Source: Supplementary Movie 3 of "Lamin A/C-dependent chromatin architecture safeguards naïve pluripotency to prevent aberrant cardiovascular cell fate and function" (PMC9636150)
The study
The authors remove or reduce lamin A/C, a nuclear lamina protein encoded by Lmna, in mouse embryonic stem cells, cardiomyocytes and mice, and test what this does to chromatin, heart cell differentiation and heart cell function.

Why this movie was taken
It is one of four movies comparing control and Lmna-/- cardiomyocytes at days 8 and 10 of directed differentiation. This one is the control at day 10. The cells come from mouse embryonic stem cells (the paper's line is E14 with an Nkx2-5-EmGFP reporter) that were aggregated, treated with Activin A, VEGF and BMP4, then plated as a monolayer. Single greyscale panel, apparently transmitted light, with no fluorescence shown and no printed label, clock or scale bar; black borders at the sides are not part of the image. The paper describes contraction movies taken at 100 frames/s with a 20x objective for at least 30 s, but for embryoid bodies; whether this applies here is unsure. The file has 1510 frames, about 151 distinct, so many are repeats. Playback speed relative to real time is unknown.

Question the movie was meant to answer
What spontaneous contractile movement, if any, do control cells show at day 10, and what are its extent, rhythm and distribution across the field?

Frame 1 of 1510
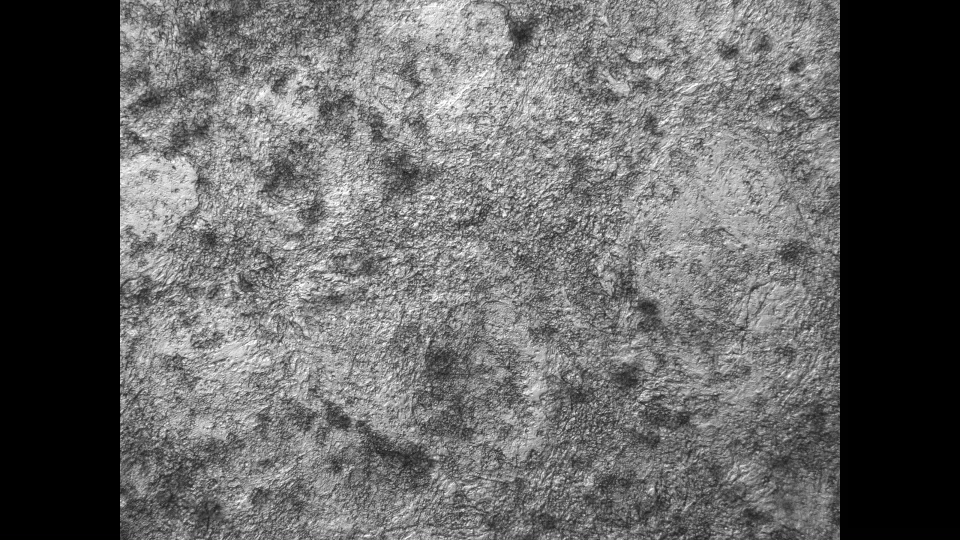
These are control cardiomyocytes, with lamin A/C intact, ten days after mouse embryonic stem cells were steered through mesoderm with Activin A, BMP4 and VEGF and replated as a sheet. In cultures like this, young cardiomyocytes are known to pace themselves: membrane currents and calcium cycling in the sarcoplasmic reticulum depolarise the cell, calcium enters and triggers more release, and myosin pulls on actin in still immature sarcomeres. Gap junctions pass the depolarisation on, and adherens junctions pass the force, so a well-coupled sheet twitches as one while a poorly coupled one beats in separate patches. The movie asks which of these the control does, as the reference for Lmna-/- cells, whose chromatin and cardiac gene programme may be altered.

The cells have grown into a confluent and uneven layer. Most of the field is densely packed and coarse in texture, probably several cells deep, with dark clumps that may be piled-up or dying cells. Smoother, flatter islands lie among them, probably thinly spread cells, possibly non-myocytes. Transmitted light cannot tell myocytes from other cells, and sarcomeres are not resolved. A single frame also cannot show whether the sheet is relaxed or mid-contraction, so beating remains to be tested.

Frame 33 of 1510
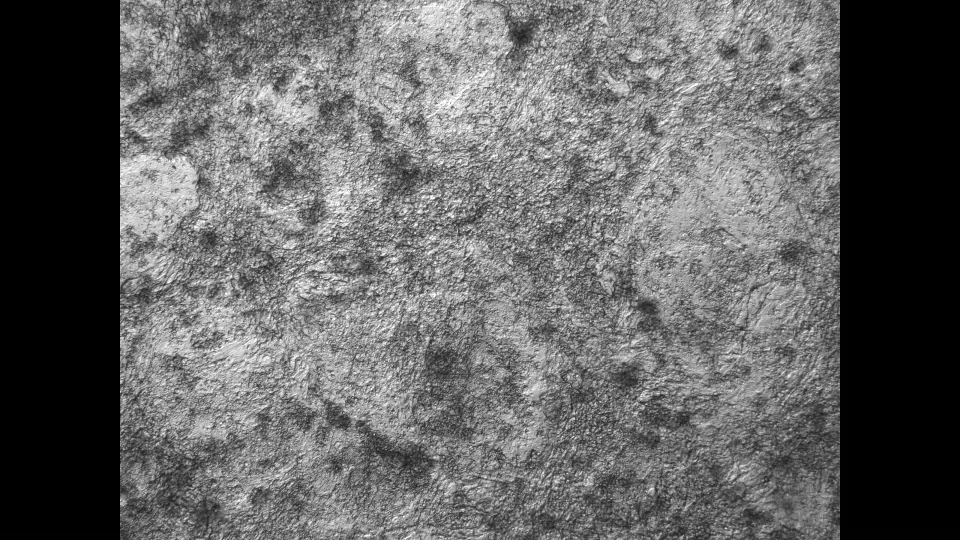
The control cardiomyocytes start a contraction, and it spreads. After a still start, the dense tissue around the small bright flat island at one edge of the field begins to pull inward. One view later the dense mid-field tissue is also being drawn together, toward the side that moved first. The tissue converges on several shortening zones and is stretched between them, so this is active shortening somewhere in the sheet and not a drift or a focus change. The far side, including the tissue around the large flat island, has hardly moved yet.

The likely driver is a depolarisation passing from myocyte to myocyte through gap junctions, each cell then releasing calcium and letting myosin shorten its immature sarcomeres. Pulling through adherens junctions must add to the movement, because some tissue between the zones lengthens. The clump near the upper edge is just starting to be carried along.

The flat islands and the dark central mass stay almost in place, so they may hold non-myocytes, firmly anchored cells or a thicker passive mass. The tissue has not yet returned, so no full beat or rhythm can be given.

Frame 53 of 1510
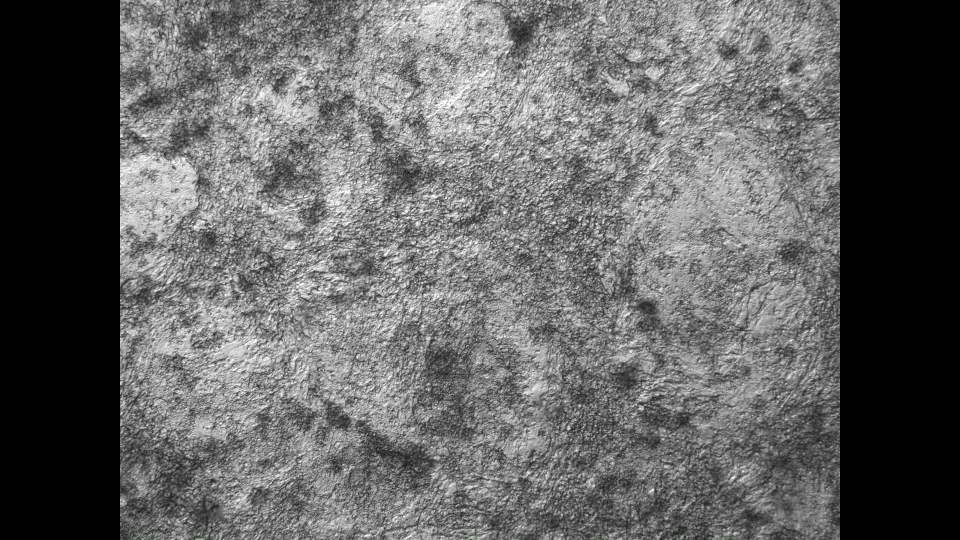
The contraction sweeps across the rest of the sheet and passes its peak. The dense mid-field tissue is near full excursion first, about half a percent of the field's width. Then the tissue below and beyond the dark central mass, and the strip under the large flat island, shorten strongly, while the tissue around the small flat island that moved first is already relaxing. The beat is therefore a travelling wave and not a set of unrelated small movements.

Mid-field cells are first drawn toward the side that contracted early and are then pulled back the other way as the late side shortens. This is what neighbours joined by strong cell-cell adhesions should do when they are activated in sequence. New zones of convergence appear on the late side, so those cells probably shorten themselves and are not only dragged. That fits depolarisation spreading through gap junctions, although no voltage or calcium signal is recorded.

The clump near the upper edge is carried with its surroundings, whereas the large flat island and the dark central mass stay nearly still while the wave passes around them. The wave may go round tissue that does not contract, or such tissue may be held too firmly to move.

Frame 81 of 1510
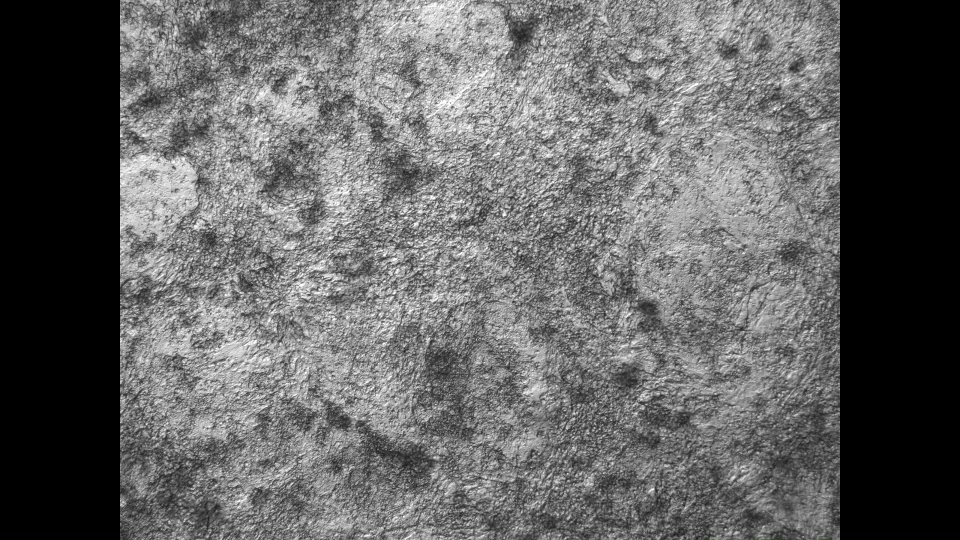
The sheet relaxes, in the same order in which it contracted. The tissue around the small flat island and then the mid-field return to their starting positions, and the last residual pull is in the tissue below the large flat island and below centre, which shortened last. The crease above the dark central mass is sharp again because the cells have come back to where they began.

This is relaxation as expected when calcium is pumped back into the sarcoplasmic reticulum and extruded, so that myosin lets go of actin and the stretched cells and matrix recoil. The return takes longer than the rise to the peak, which is usual for heart muscle, because clearing calcium and detaching cross-bridges are slower than releasing calcium.

The near-complete return rules out a weak shortening that is held, and argues against slow migration or remodelling. Because the late side relaxes late, each region seems to run a similar twitch that starts at a different time, as a conducted wave would produce. One beat is now almost complete, but a second is needed before any rhythm can be given.

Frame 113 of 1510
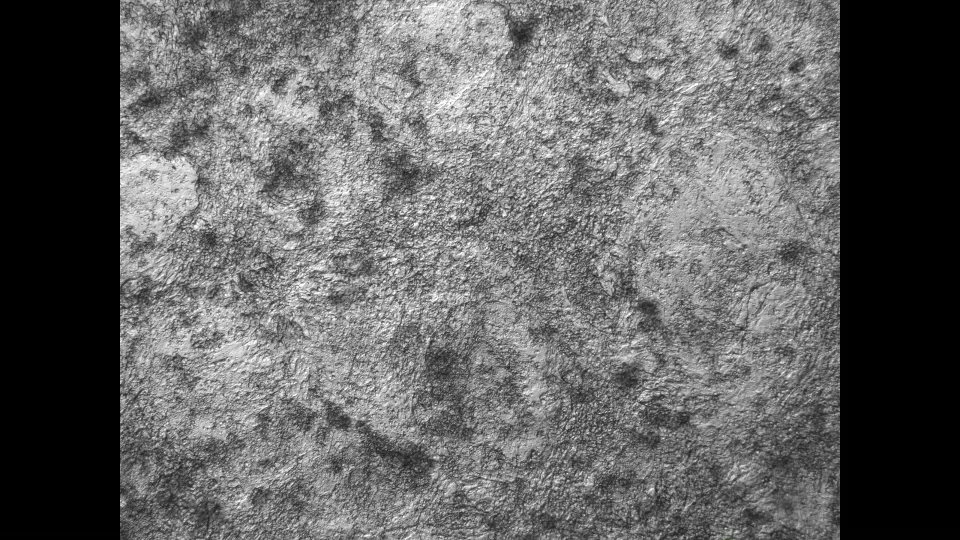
The sheet finishes relaxing and rests. The last slight pull in the tissue that contracted latest fades early in this interval. After that the dense tissue is still everywhere, in the position it held before the beat, and the curved crease above the dark central mass stays sharp.

This is the resting phase, or diastole, of the sheet. Calcium is probably being held low by reuptake and extrusion, with myosin largely detached, while pacemaking currents bring some group of cells slowly back toward threshold. In mouse embryonic stem cell-derived cardiomyocytes, blocking L-type calcium channels or the sodium-calcium exchanger stops spontaneous beating, while blocking the funny current only slows it (PMC6042741). The next beat therefore probably depends on calcium entry and exchange as much as on a single pacemaker current.

The whole field rests together, which means that the travelling beat has left every region before a new one starts. No second movement has yet occurred, so the rhythm is still unknown.

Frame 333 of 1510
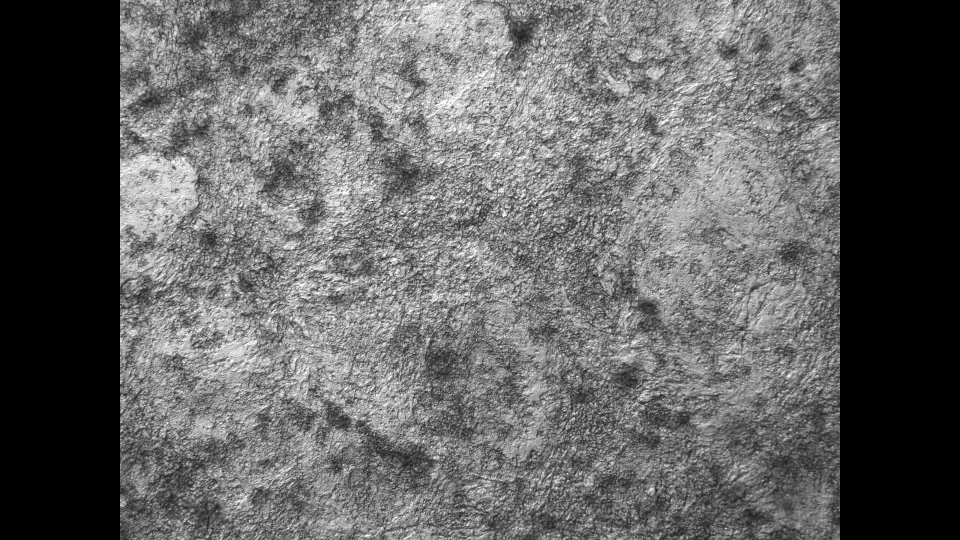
The control sheet beats twice more, so its contraction is spontaneous and rhythmic. The two beats start about 110 frames apart, the same spacing as from the first beat to the second, and reach nearly the same displacement. Each runs the same course: the tissue around the small flat island shortens first, then the mid-field with its crease and fan-like folds, then the tissue below and beside the large flat island, and relaxation follows in the same order.

A repeated starting place and direction point to one dominant pacing site near or beyond that edge of the field, with the rest of the sheet driven through gap junctions. Separate groups with their own pace would be expected to change their relative timing. The spread takes about a quarter of the cycle, so conduction is slow relative to the beat, as might be expected of immature cells following a path around quiet tissue.

The sheet rests in the same shape after each beat, so calcium clearance and elastic recoil restore the cells fully before the next activation. The flat islands and the dark central mass again barely move. Real beats per minute cannot be given without the playback speed.

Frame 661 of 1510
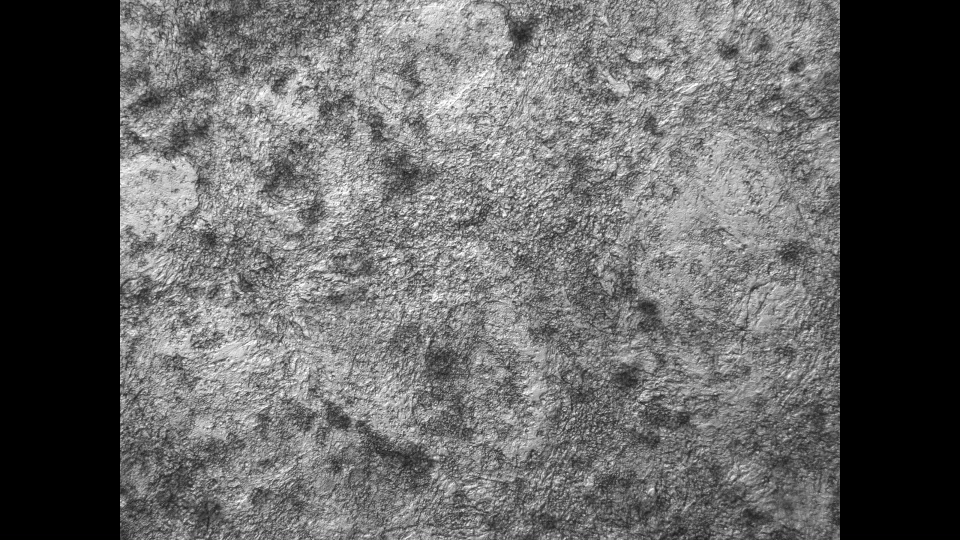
The control cardiomyocytes complete three more beats, evenly spaced at about 110 to 115 frames, and end at rest. Beat size stays within a few percent, so the myocytes keep releasing and clearing similar amounts of calcium, as far as movement can tell.

The wave again enters from the tissue around the small flat island, crosses the dense mid-field and reaches the tissue below centre and under the large flat island about a quarter of a cycle later. Each patch is displaced for about a third of the cycle, but because the patches act in sequence some part of the sheet is moving for about half of it. The true common rest is therefore the other half, and the movement is not a brief twitch in one place.

Roughly two-thirds to three-quarters of the field moves measurably in each beat, so coupling is widespread. The large flat island, the upper flat island and the dark central mass hardly take part, although their edges adjoin tissue that is pulled on every beat. Non-myocytes, poor coupling or firm anchorage could explain them, and the movie cannot choose between these. Adhesions hold, with no visible tearing or net displacement.

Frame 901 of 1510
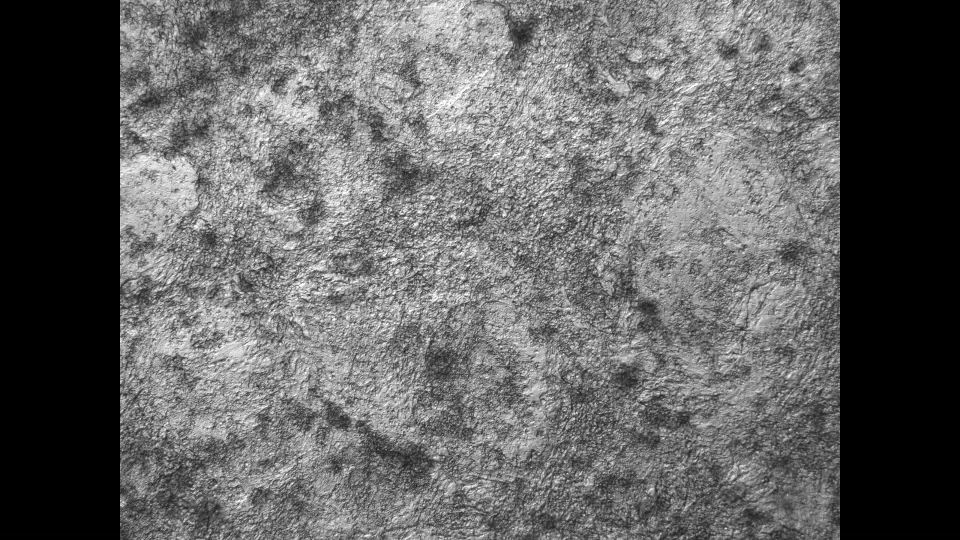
The control sheet beats twice more, at the same spacing and size, from the same resting shape. The crease above the dark central mass shifts and softens with each beat and then returns, because the cells around it are carried toward the shortening zone just above and recoil when it relaxes.

The rise of each beat is faster than its fall. That asymmetry is typical of heart muscle, where calcium release and cross-bridge attachment are quick and relaxation waits on calcium removal. Each beat is followed by a clear common rest, so even the late-activated tissue has time to recover before the next wave. Incomplete relaxation would have shown as a creeping rest position, and none is seen beyond a very small shift.

The order of activation is unchanged, which keeps the evidence for a single dominant pacing site on the side of the small flat island. That site may lie outside the field. The flat islands remain nearly still, but most of the dense tissue between them is moved, either by its own shortening or by the pull of its neighbours. The interval ends in diastole.

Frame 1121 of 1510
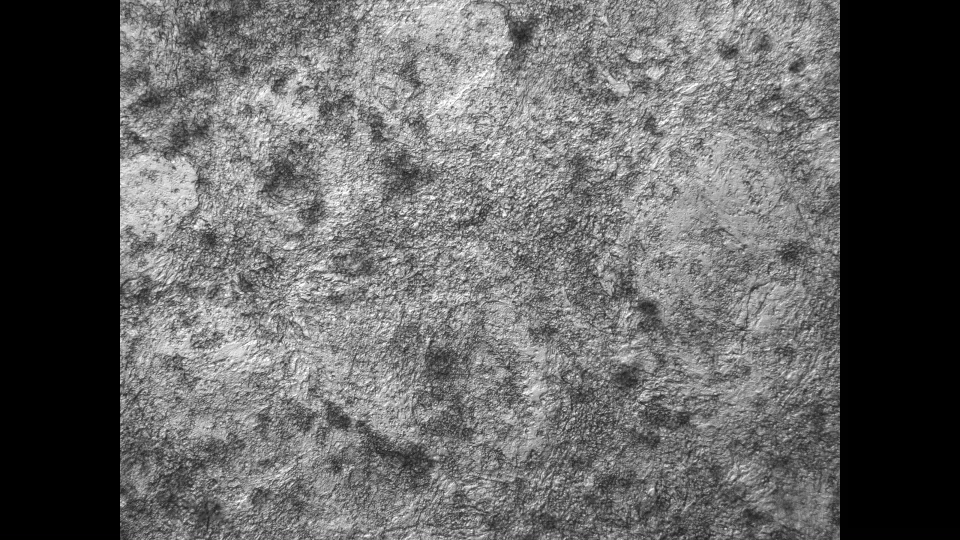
The control cardiomyocytes beat twice more, and the sheet then settles back to rest. Nine earlier contractions and relaxations would have exposed weak attachments, yet there is no visible tearing, detachment or contracture, so adhesions to neighbours and substrate are holding under repeated load. This is the reference for Lmna-/- cells, but it does not show that lamin A/C provides the stability.

The movement reaches different tissue at different moments because it is conducted. The tissue around the small flat island goes first, then the mid-field, then the regions below centre and under the large flat island. A region watched alone therefore seems to shift in steps: it is pulled one way by neighbours that contract early, shortens, and is pulled back by neighbours that contract late. The phase differences between groups are real but fixed from beat to beat, which fits one wave and not independent pacemakers.

The second of these beats follows the first at about the usual interval, with only slight variation. The flat islands and the dark central mass still take little part, and the rest position at the end matches that of earlier diastoles.

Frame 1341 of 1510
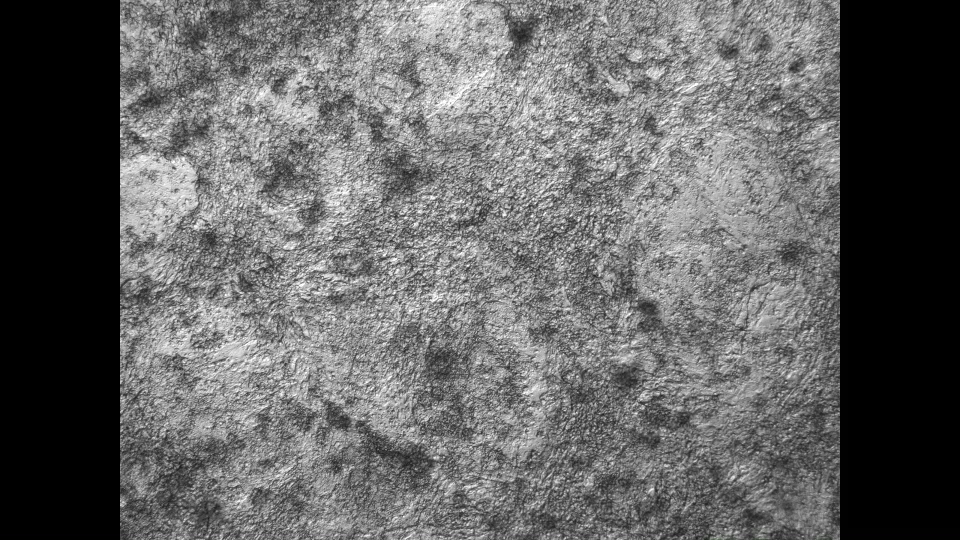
The control myocytes beat twice more and relax back to the same shape, with no sign of fatigue, contracture or remodelling. Displacement is as large as in the earliest beats. The interval from the first of these beats to the second is slightly longer than average, by under a tenth of a cycle, which could be normal pacemaker variability or partly the coarse sampling.

The wave still runs from the tissue around the small flat island across the mid-field to the tissue under the large flat island. Neighbouring parts, such as the mid-field crease and the folds beside it, move almost together, because they lie at nearly the same distance along the path. The two ends of the field are separated by about a quarter of a cycle, so the sheet does not contract as one instant twitch.

Dense tissue beside the shortening zones lengthens as the zones shorten, so part of the layer acts as a passive elastic link that stores strain and helps pull the cells back. The mid-field has returned to rest by the end, and the last slight pull is fading elsewhere as the sheet enters diastole.

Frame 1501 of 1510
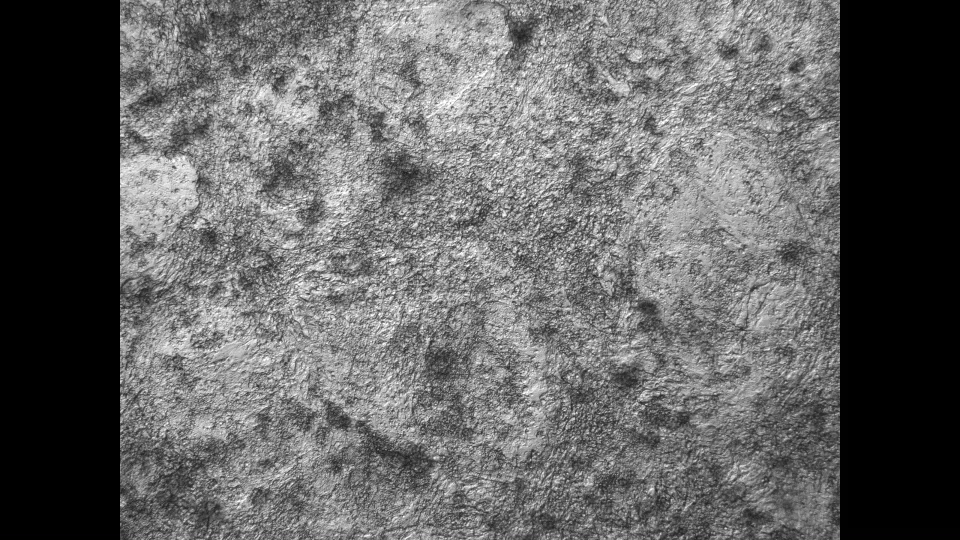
The control myocytes complete a thirteenth beat, rest, and begin a fourteenth as the movie ends. The thirteenth is as large as the first and spreads in the same order. After a common diastole the tissue around the small flat island starts to move, and in the last view it is pulling inward again while the mid-field and far side have hardly stirred. The final state is therefore the start of systole and not rest, and it catches the wave at the side from which every earlier beat entered.

The sheet's layout and rest position are unchanged apart from a very small shift, so calcium removal, recoil and adhesions have kept pace with every beat.

Overall, day-10 control cells beat with small displacements but widely and regularly: about one beat every 114 frames, spreading over most of the dense tissue as a wave. A dominant pacing site with gap-junction conduction explains this best, though only calcium or voltage imaging could show it directly. Whether the still islands lack myocytes, are uncoupled or are too firmly anchored remains open. The real rate is unknown, and any effect of lamin A/C needs the Lmna-/- comparison.

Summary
Day-10 control cardiomyocytes, with lamin A/C intact, form a dense, uneven sheet that beats spontaneously, regularly and over most of the field. Thirteen complete beats and the start of a fourteenth are visible, about 114 frames apart. From other work, mouse stem cell-derived myocytes pace themselves through L-type calcium entry, sodium-calcium exchange, calcium release from internal stores and a smaller contribution from the funny current (PMC6042741). None of these steps is imaged here.

The first beat starts by frame 22 in the tissue around the small bright flat island, crosses the mid-field by frame 31, peaks near frame 43 and reaches the tissue below centre and under the large flat island last. Relaxation follows in the same order and is slower than the rise. Every later beat repeats this, so what first looked like separate weak patches is one travelling contraction. Rest positions shift very little and displacement does not decline, so relaxation is essentially complete each time. At frame 1501 the next beat has just begun. A dark streak in the kymograph at about frames 750-1100 is probably floating material, not contraction.

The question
The movie answers it. Control cells contract spontaneously. The extent is small, up to about half a percent of the field's width, with local areal shortening of roughly a tenth at most; these are estimates from an unlabelled image. The rhythm is regular: intervals average 11.4 distinct views and vary by about 3%, part of which is sampling. Each patch is displaced for about a third of the cycle. About two-thirds to three-quarters of the field moves; the flat islands and the dark central mass barely do. The wave takes about a quarter of a cycle to cross. Beats per minute, force and conduction speed in real units cannot be given. In the companion day-10 Lmna-/- movie the cells form suspended strands that beat about every six distinct views, but unknown frame intervals and the different architecture prevent a conclusion about lamin A/C from this pair.

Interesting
First, the same order of activation in all thirteen beats suggests one dominant pacing site at or beyond the edge near the small flat island. Confidence is high for the order and moderate for a single pacemaker. Calcium or voltage mapping would locate it, and a gap junction blocker should slow or break the wave. Coupling is relevant to the wider study because Lmna-/- mouse hearts have less connexin 43 at intercalated discs (PMC3419749).

Second, the flat islands stay almost still while the wave passes around them. They may be non-myocytes, uncoupled myocytes or firmly anchored cells. The stillness is certain, its cause is not. Nkx2-5-EmGFP, troponin and connexin-43 staining, with traction force microscopy, would separate these.

Third, mid-field tissue is pulled first toward the early side and then back toward the late side, and some tissue lengthens while its neighbours shorten. This shows mechanical coupling and means that movement alone does not mark a contracting cell. Confidence is high for the pattern. Calcium imaging beside displacement mapping would tell active from passive cells; blebbistatin should abolish the movement while leaving the calcium wave, and slowing SERCA should prolong relaxation.

